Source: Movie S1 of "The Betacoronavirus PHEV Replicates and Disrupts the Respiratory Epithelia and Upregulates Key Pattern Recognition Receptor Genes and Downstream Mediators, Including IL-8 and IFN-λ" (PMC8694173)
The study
The authors grow primary tracheal epithelial cells from newborn pigs on porous inserts at an air-liquid interface for about 27 to 30 days, so that they differentiate into a layered airway epithelium that includes ciliated and mucus-secreting cells. They inoculate these cultures with a pig betacoronavirus, PHEV (strain 67N), and study the effects on the epithelium and its innate immune response.

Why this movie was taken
This is the mock-inoculated culture, given infection medium without virus for 6 h, then washed and given fresh medium in the plate well; a companion movie shows virus-inoculated cultures. Single panel, transmitted light without fluorescent markers (probably relief contrast on an inverted microscope, as used for the paper's other micrographs). Printed labels give hours post-inoculation (hpi), from 6hpi to 48hpi. It is probably separate short clips joined together, not one continuous time-lapse, and the field may differ between clips; this is not stated. Frame interval and scale are not given.

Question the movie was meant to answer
What do the surface of the culture and its ciliary activity look like at different times after inoculation without virus?

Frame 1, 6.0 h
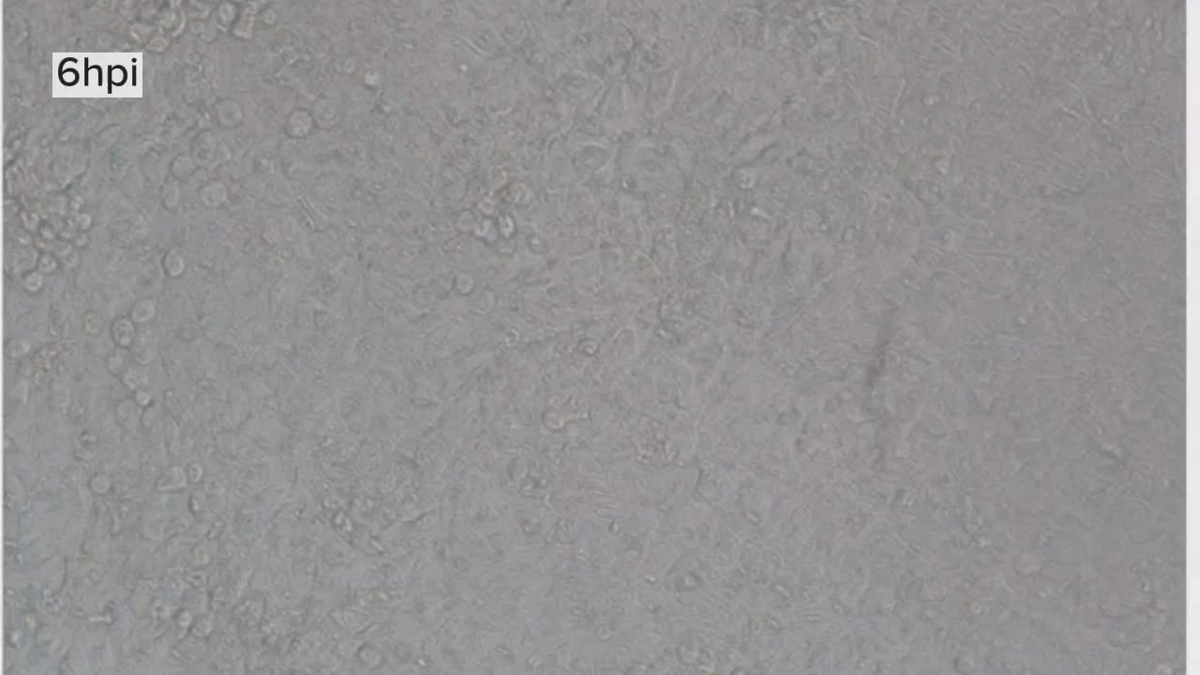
The culture is a pig tracheal epithelium rebuilt on a porous insert. Basal cells grip the membrane and replace lost cells, while ciliated and mucus-secreting cells face the air, with junctions sealing neighbours into a barrier. In working airway, dynein motors burn ATP to slide the microtubule doublets of each cilium, and beating cilia, typically at several to more than ten strokes per second, carry mucus and trapped particles away. This culture received medium without virus, so it tests how much surface change and ciliary activity come from handling, washing and time alone, the baseline for judging PHEV-inoculated cultures.

At 6 h, around the end of the mock exposure, the epithelium looks like a continuous sheet: fine, crowded relief runs across the field with no obvious hole or retracting edge. Rounded, refractile cells lie singly and in clusters, mostly on one side of the field. They are probably shed or loosely attached cells that washing did not remove, though bulging secretory cells could look similar, so they do not by themselves indicate injury. Contrast here comes from refraction, so it identifies neither cell type nor viability. Individual cilia are not resolved, and beating can only be judged from rapid local flicker between successive frames.

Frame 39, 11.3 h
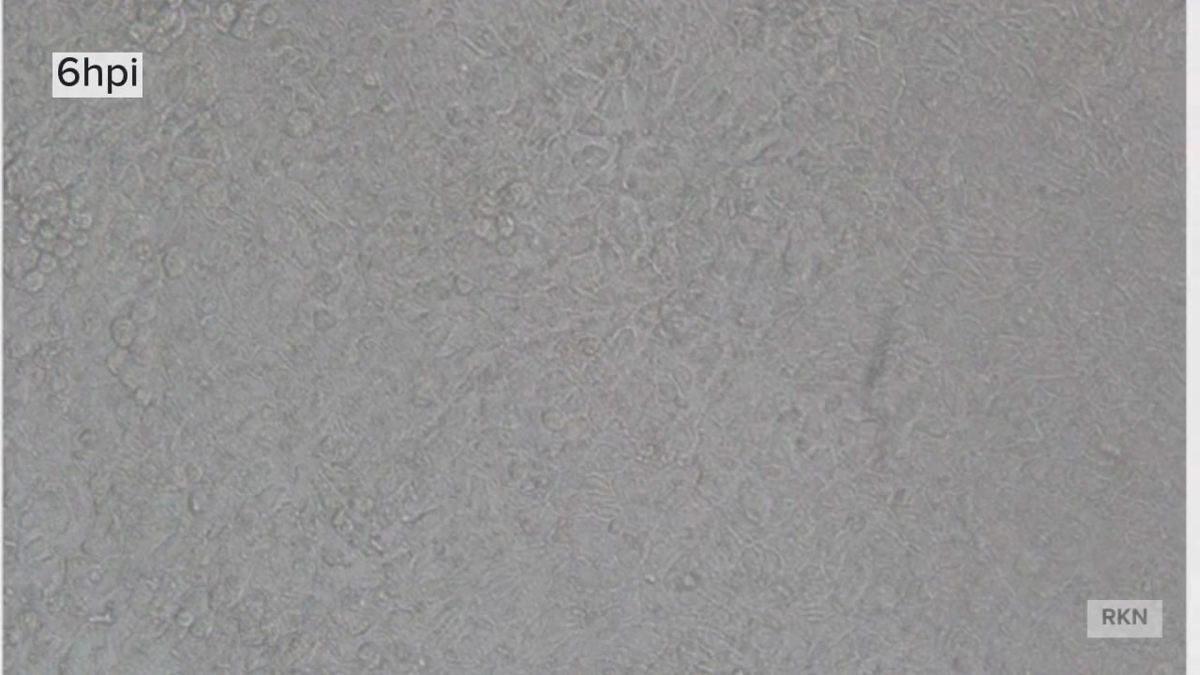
The epithelium holds steady through this stretch, which still belongs to the 6 hpi recording because the printed label has not advanced. The sheet stays continuous, and the rounded cells keep their places singly and in clusters, with none seen detaching or drifting off. They are therefore probably anchored to their neighbours or held in residual mucus. At a few isolated spots, however, the surface is not still: a small bright body in one cluster jitters back and forth again and again without going anywhere, while the sheet around it does not. Cilia beating beneath or beside a tethered body would do this, so these may be the first signs of ciliary activity, though a loose body rocking in fluid would look similar.

The rounded cells gradually lose their crisp outlines while fine, elongated relief between them sharpens. A small focus shift explains this better than cells flattening, since it affects the whole field while positions stay fixed. It suggests that the rounded cells and the linear relief lie at different heights, as expected in a layered epithelium, but the lines could be cell borders, surface folds or mucus strands. Individual strokes and a beat rate cannot be read.

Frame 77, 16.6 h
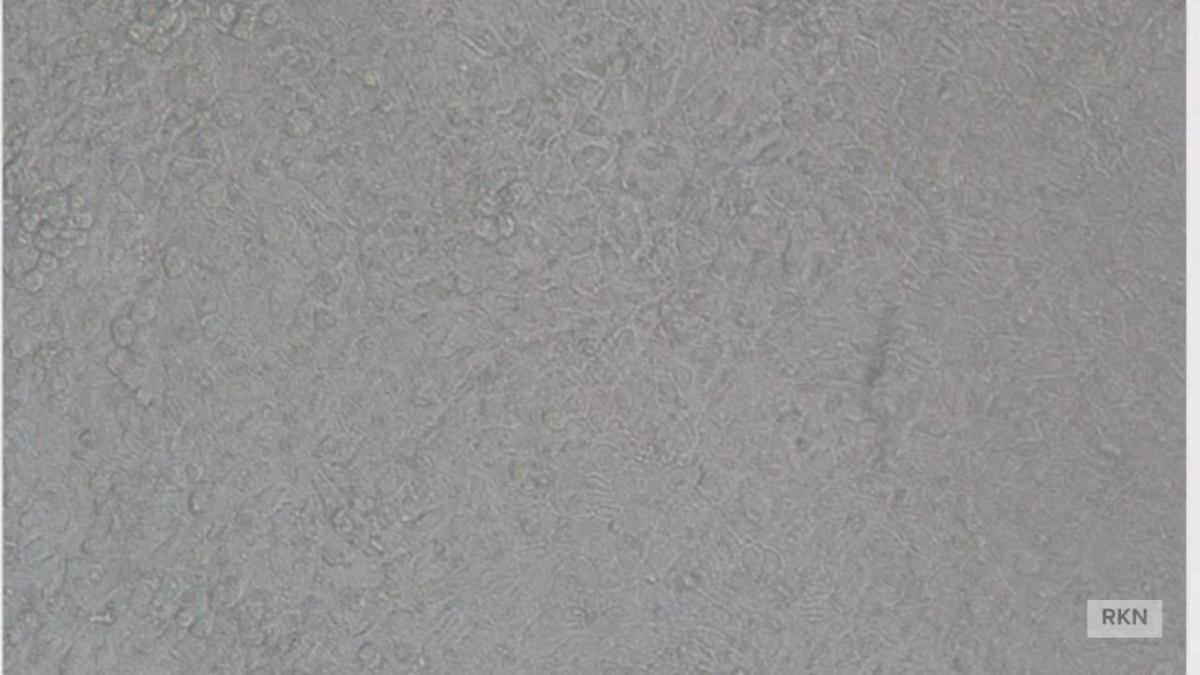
The epithelium keeps its layout here: the sheet stays continuous, and the grape-like cluster, the short chain of rounded cells and the single cells keep the same neighbours and outlines. The 6 hpi label fades out without a new one replacing it, but the same cells remain in place, so this is still the 6 hpi field. It probably spans far less time than the frame-derived hours suggest, so it cannot show that the epithelium stayed stable for ten hours.

Even over a short clip, loose cells in a strong, directed mucus stream should shift, and none do. The rounded cells are probably held by neighbours or sticky mucus, or local flow is weak. The same small bright body keeps jittering in its cluster, and a handful of other scattered spots flicker too, well above the rest of the field, which stays quiet. That pattern fits a few patches of cilia that rock what lies on them without carrying it away. In other airway cultures on inserts, cilia can likewise beat in poorly aligned patches that stir fluid locally. The beating itself and its rate remain unresolved, and a quiet area need not lack active cilia.

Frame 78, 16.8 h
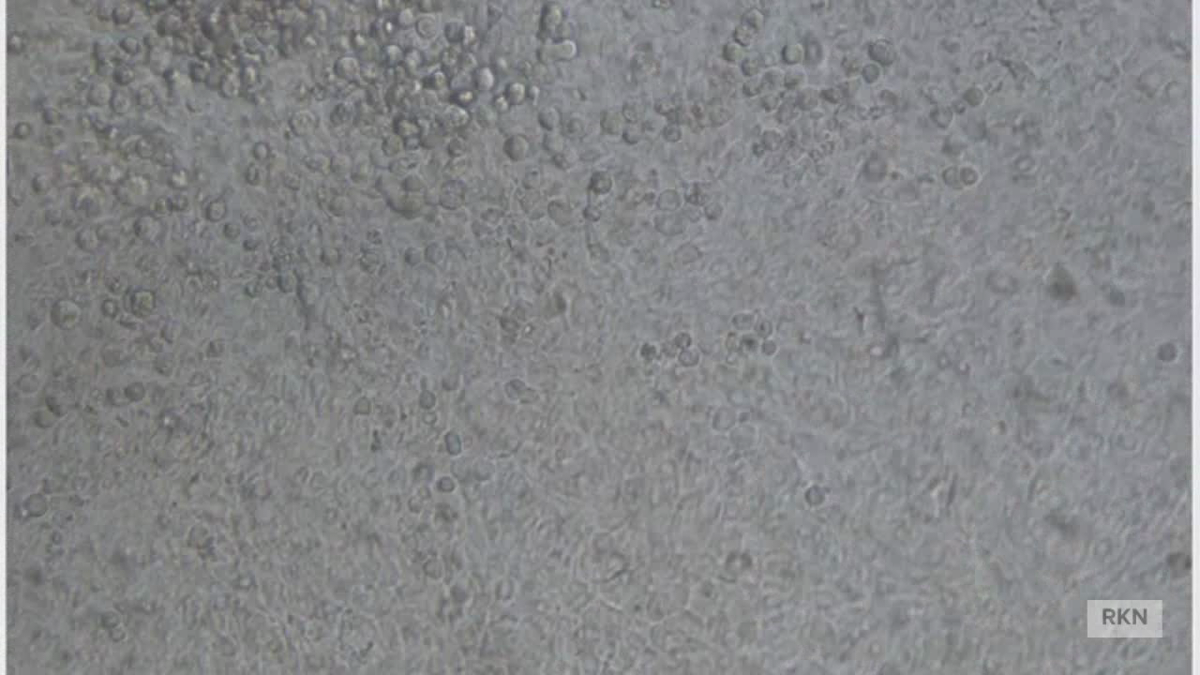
The epithelium now in view is almost certainly a different patch, probably the start of the next recording. The grape-like cluster and cell chain are gone, and dozens of rounded cells appear at once in new places, too abruptly for shedding or migration. No hpi label is readable yet, so its age is unknown and the difference is not a measured change.

This patch carries far more rounded, refractile cells, heaped along one edge and thinning to singles and small groups elsewhere, while fine relief continues between them with no evident hole. Airway epithelia normally extrude worn-out cells while neighbours close the gap beneath, so the heap is probably shed cells gathered by mucus, fluid flow or washing; locally raised secretory cells remain possible. Whatever their origin, no virus was added, so rounded cells alone cannot be read as PHEV damage in the companion culture. Their viability and any ciliary beating remain undetermined.

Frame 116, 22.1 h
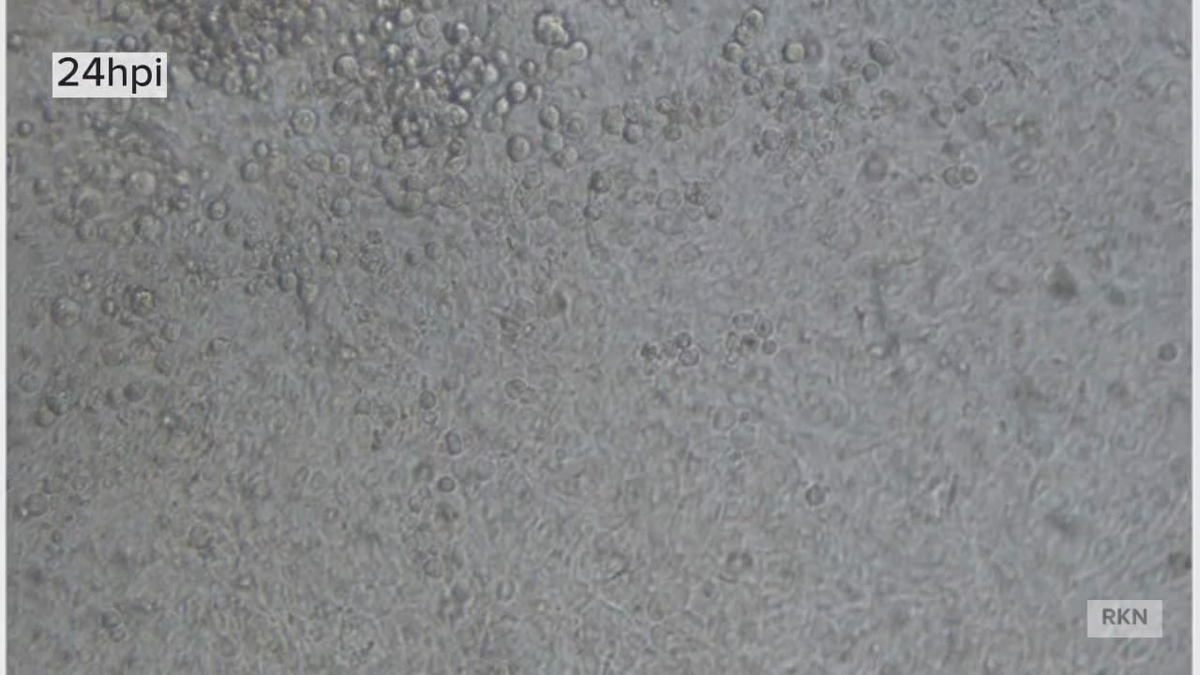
The epithelium can now be dated: the label fading in reads 24hpi over the same cells as before, so this patch is the culture a day after mock inoculation, about 18 h after the medium was removed. The sheet remains continuous, with fine relief between the rounded cells and no evident gap.

Something on the surface is turning loose cells. A small clump of large, pale cells at the margin of the heap rotates steadily counterclockwise as viewed until about 20.6 h and then almost stops, while the pair of cells joined to it moves along by roughly half a cell's width and halts at the same time. A group within the heap creeps round more slowly in the same sense. Isolated cells close by stay fixed, so neither movement of the whole insert nor refocusing, which also sharpens the heap, explains this. Cilia beating beneath the clump are the likely drive, pushing its underside until mucus or a neighbour catches it; drift in residual fluid is less likely because the motion is circular and so local, but cannot be excluded. No directed stream carries cells away, so this suggests active cilia without giving a beat rate or showing coordinated clearance.

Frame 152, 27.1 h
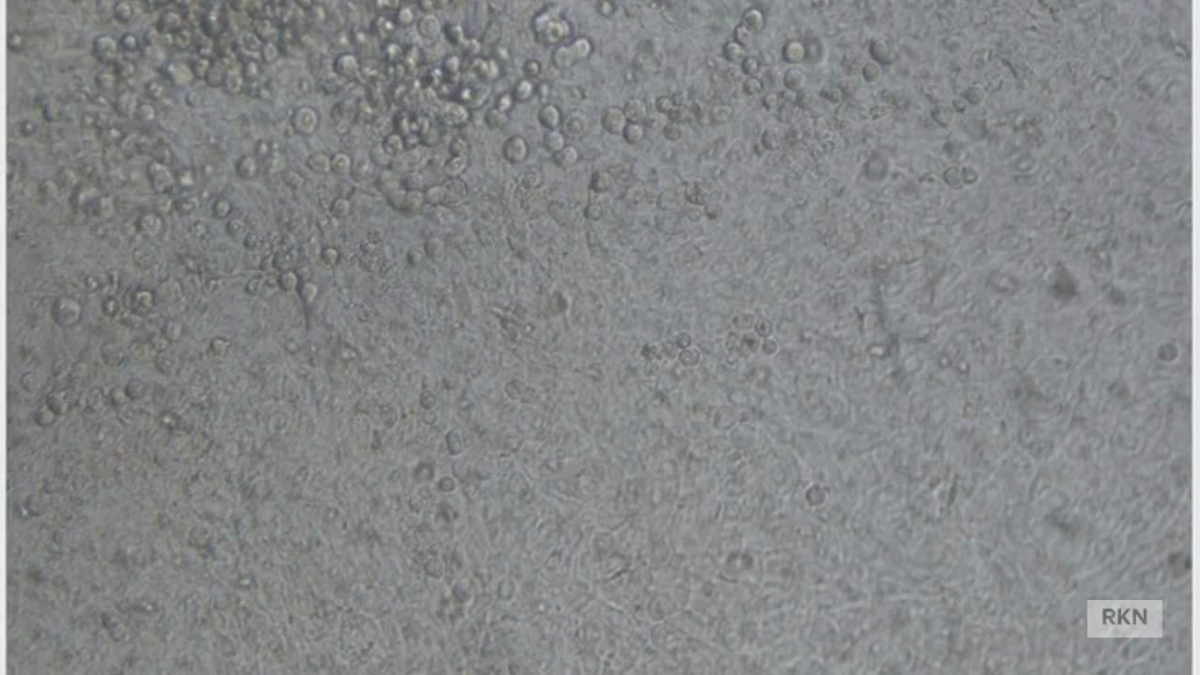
The epithelium stays continuous at 24 hpi, and the loose cells beside the heap now move little. The pale clump that had been turning keeps its arrangement, shifting by only a small fraction of a cell. Several cells in the heap, and an isolated pair on its other side, creep gradually by about a quarter of a cell's width, and the group within the heap goes on turning very slowly in the same direction. Single cells only a cell or two away stay fixed, so the whole insert did not shift.

Slow creep beside firmly held cells fits a sticky, tethered clump that cilia still push from below but can no longer turn freely. The halt therefore does not show that beating stopped, since mucus or packing against neighbours would be enough. Settling in residual fluid remains possible, and gradual refocusing, which sharpens cells here, may account for part of the small apparent shifts.

This supports loose attachment in this patch, but not cell death or coordinated clearance. The label then fades while the same cells remain, so no later time point has begun.

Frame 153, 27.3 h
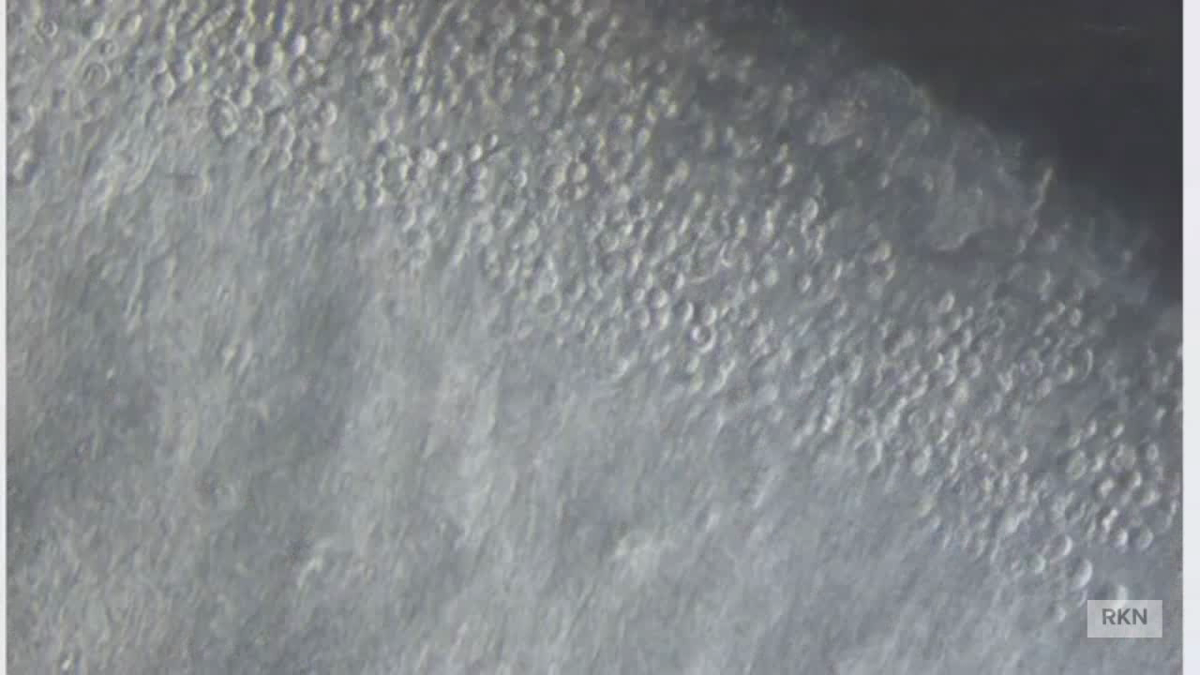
The epithelium in view is almost certainly another patch, probably the start of the next recording. The heap and its neighbouring groups vanish at once, replaced by a broad band of rounded cells curving beside a dark border. No hpi label is readable, so this is not a change the epithelium made.

The border is probably the insert's rim, though an exposed or retracted edge of the sheet cannot be excluded. Rounded cells crowd along it, and ragged, translucent material, perhaps mucus or layered cells, lies between them and the edge. Away from the band the epithelium continues as finely streaked relief without an obvious gap. In other airway cultures, cilia can drive circling flow that carries mucus and cell debris around the insert (PMC4975472; PMC5799192); whether such flow would collect cells at a rim is a guess, and washing, the fluid meniscus or crowded growth there could build the band too. Stronger shading here exaggerates cell relief, so more rounded cells than in the 24 hpi patch do not show increased shedding with age. Ciliary beating cannot be judged across this cut.

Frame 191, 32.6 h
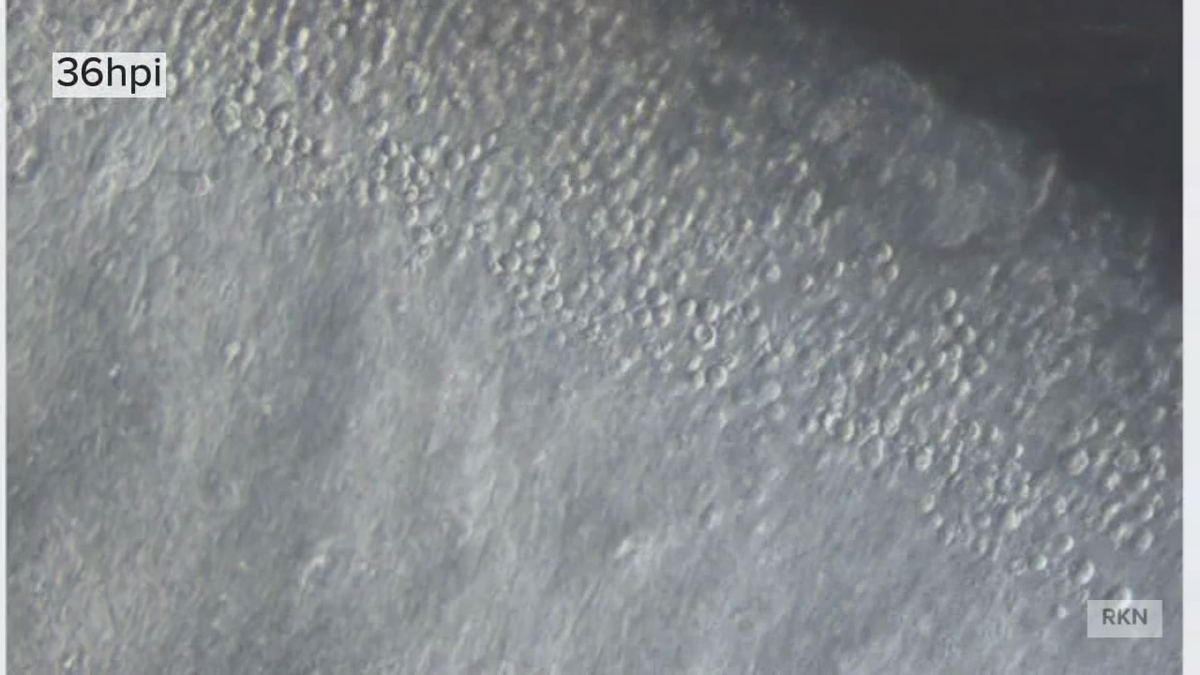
The epithelium can now be dated to 36 hpi, about 30 h after the mock medium was removed, because the label fades in over the same band of rounded cells. It is visibly moving the cells that lie on it. Within the band several small groups, each about four cells across, turn in place: loose cells circle their centre by about half a cell's width or more, some groups clockwise as viewed and at least one next to the ragged material counterclockwise. The band's inner margin and the sheet beyond it hold still apart from a slight shift of the whole field, and the ragged material neither retracts nor advances.

Neighbouring groups turning in opposite senses cannot come from drift, drainage or refocusing of the insert. The likely drive is cilia beating in circular patterns beneath each group. In human bronchial cultures, ciliary beats form such domains from a few ciliated cells upward, and clockwise and counterclockwise swirls coexist in one culture (PMC5799192). The cells circle locally and none is seen travelling along the rim.

Late in the stretch, cells along the inner margin sharpen while many nearer the border blur into streaks, which is refocusing through cells at different heights. Cilia and their beat rate stay unresolved.

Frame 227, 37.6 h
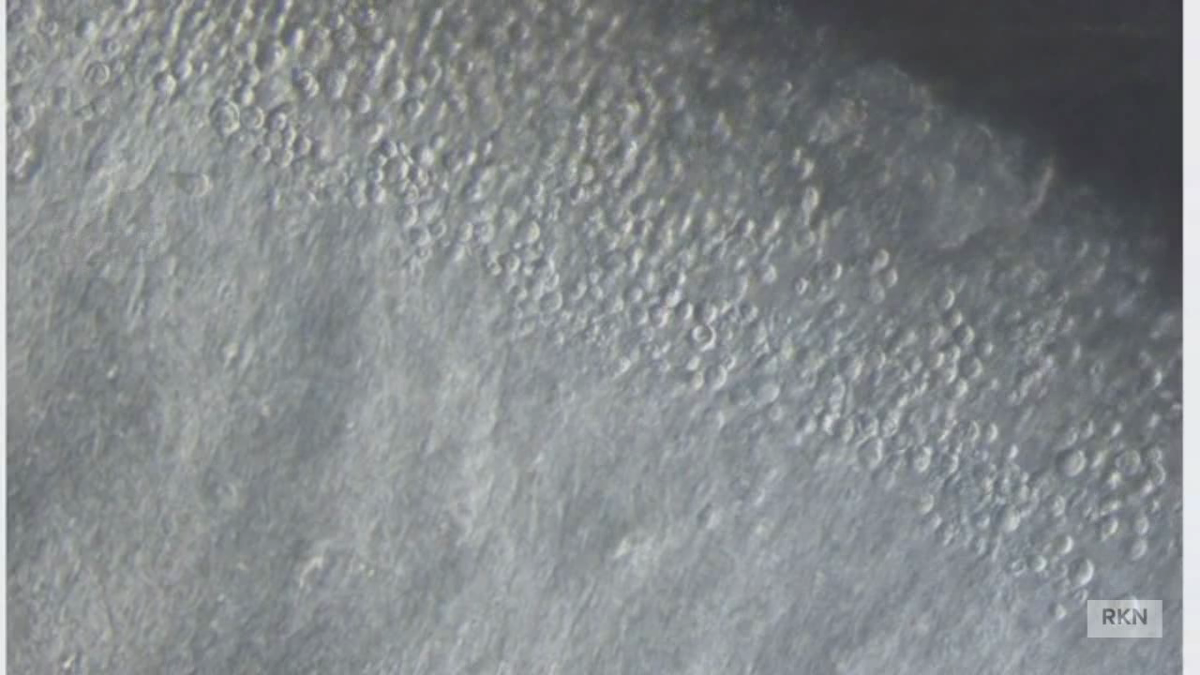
The epithelium at 36 hpi keeps turning the loose cells in its band. The same small groups rotate in the same directions as before, with no sign of stopping: cells circle by between half and a whole cell's width more, some sliding past one another and losing their earlier neighbours. The rosette and the clump beside it on the inner margin stay put, as does the ragged material, so tethered and mobile cells lie side by side. The label fades over these same cells, so no later time point has begun.

Motion that keeps one sense throughout the recording means a continuing drive, which fits cilia that are still beating beneath these groups; a nudge, a draining film or settling cells should fade or share one direction. Each group turns on the spot, so this ciliary activity stirs without clearing, as expected where beating is aligned only over a few cells.

More rounded cells farther back in the band now show crisp rims, but many sharpen in place as focus moves, so they were not newly shed or swollen. Because the patches differ, stronger motion here than at 24 hpi does not show that ciliary activity rose, and the beat rate remains unresolved.

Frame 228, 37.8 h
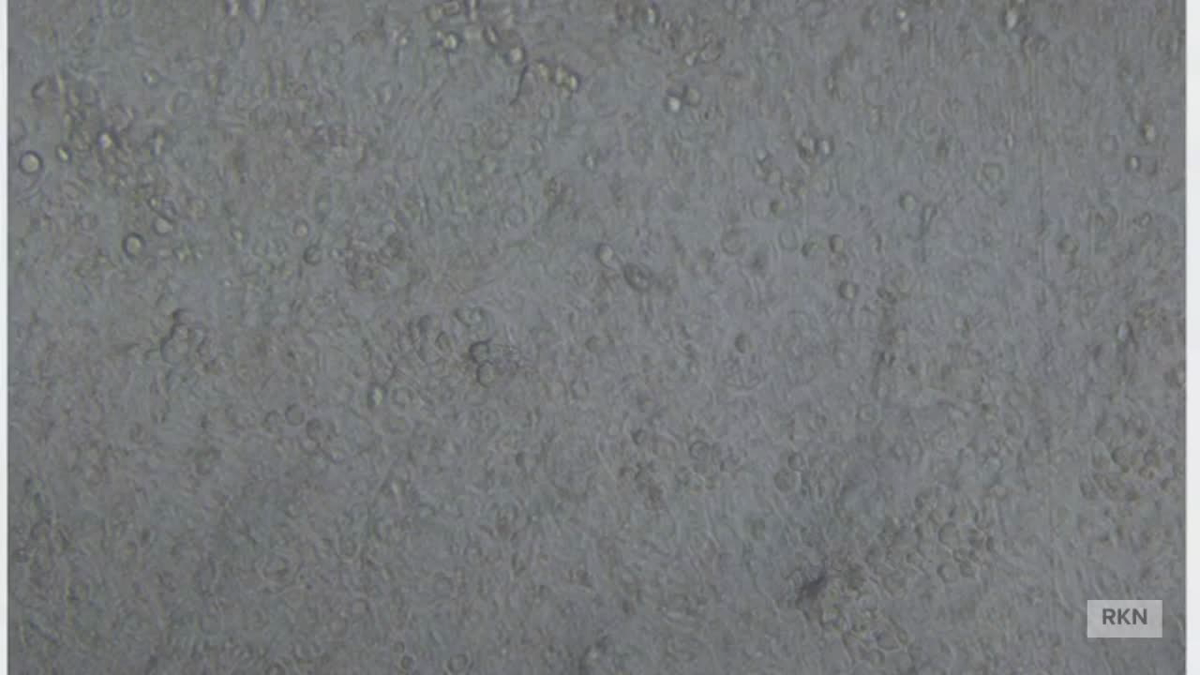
The epithelium in view is almost certainly another patch, probably the start of the last recording. The rim, ragged material and crowded band vanish at once, far too abruptly for cells to disperse or a border to close. No hpi label is readable yet, so its age is unconfirmed and the difference is not a measured change.

This patch keeps a continuous carpet of fine relief with no obvious hole or retracting edge, so its barrier layer appears intact, though transmitted light cannot test the junctions. Rounded cells lie scattered singly, in short chains and in cobblestone-like clusters, a few beside small dark clumps. The clumps may be shed cells compacted in mucus, and the clusters may be extruded cells or secretory cells bulging in place. Relief contrast is flatter here, so fainter, seemingly sparser rounded cells do not show that shedding slowed or that cells were cleared. Ciliary beating cannot be judged across this cut.

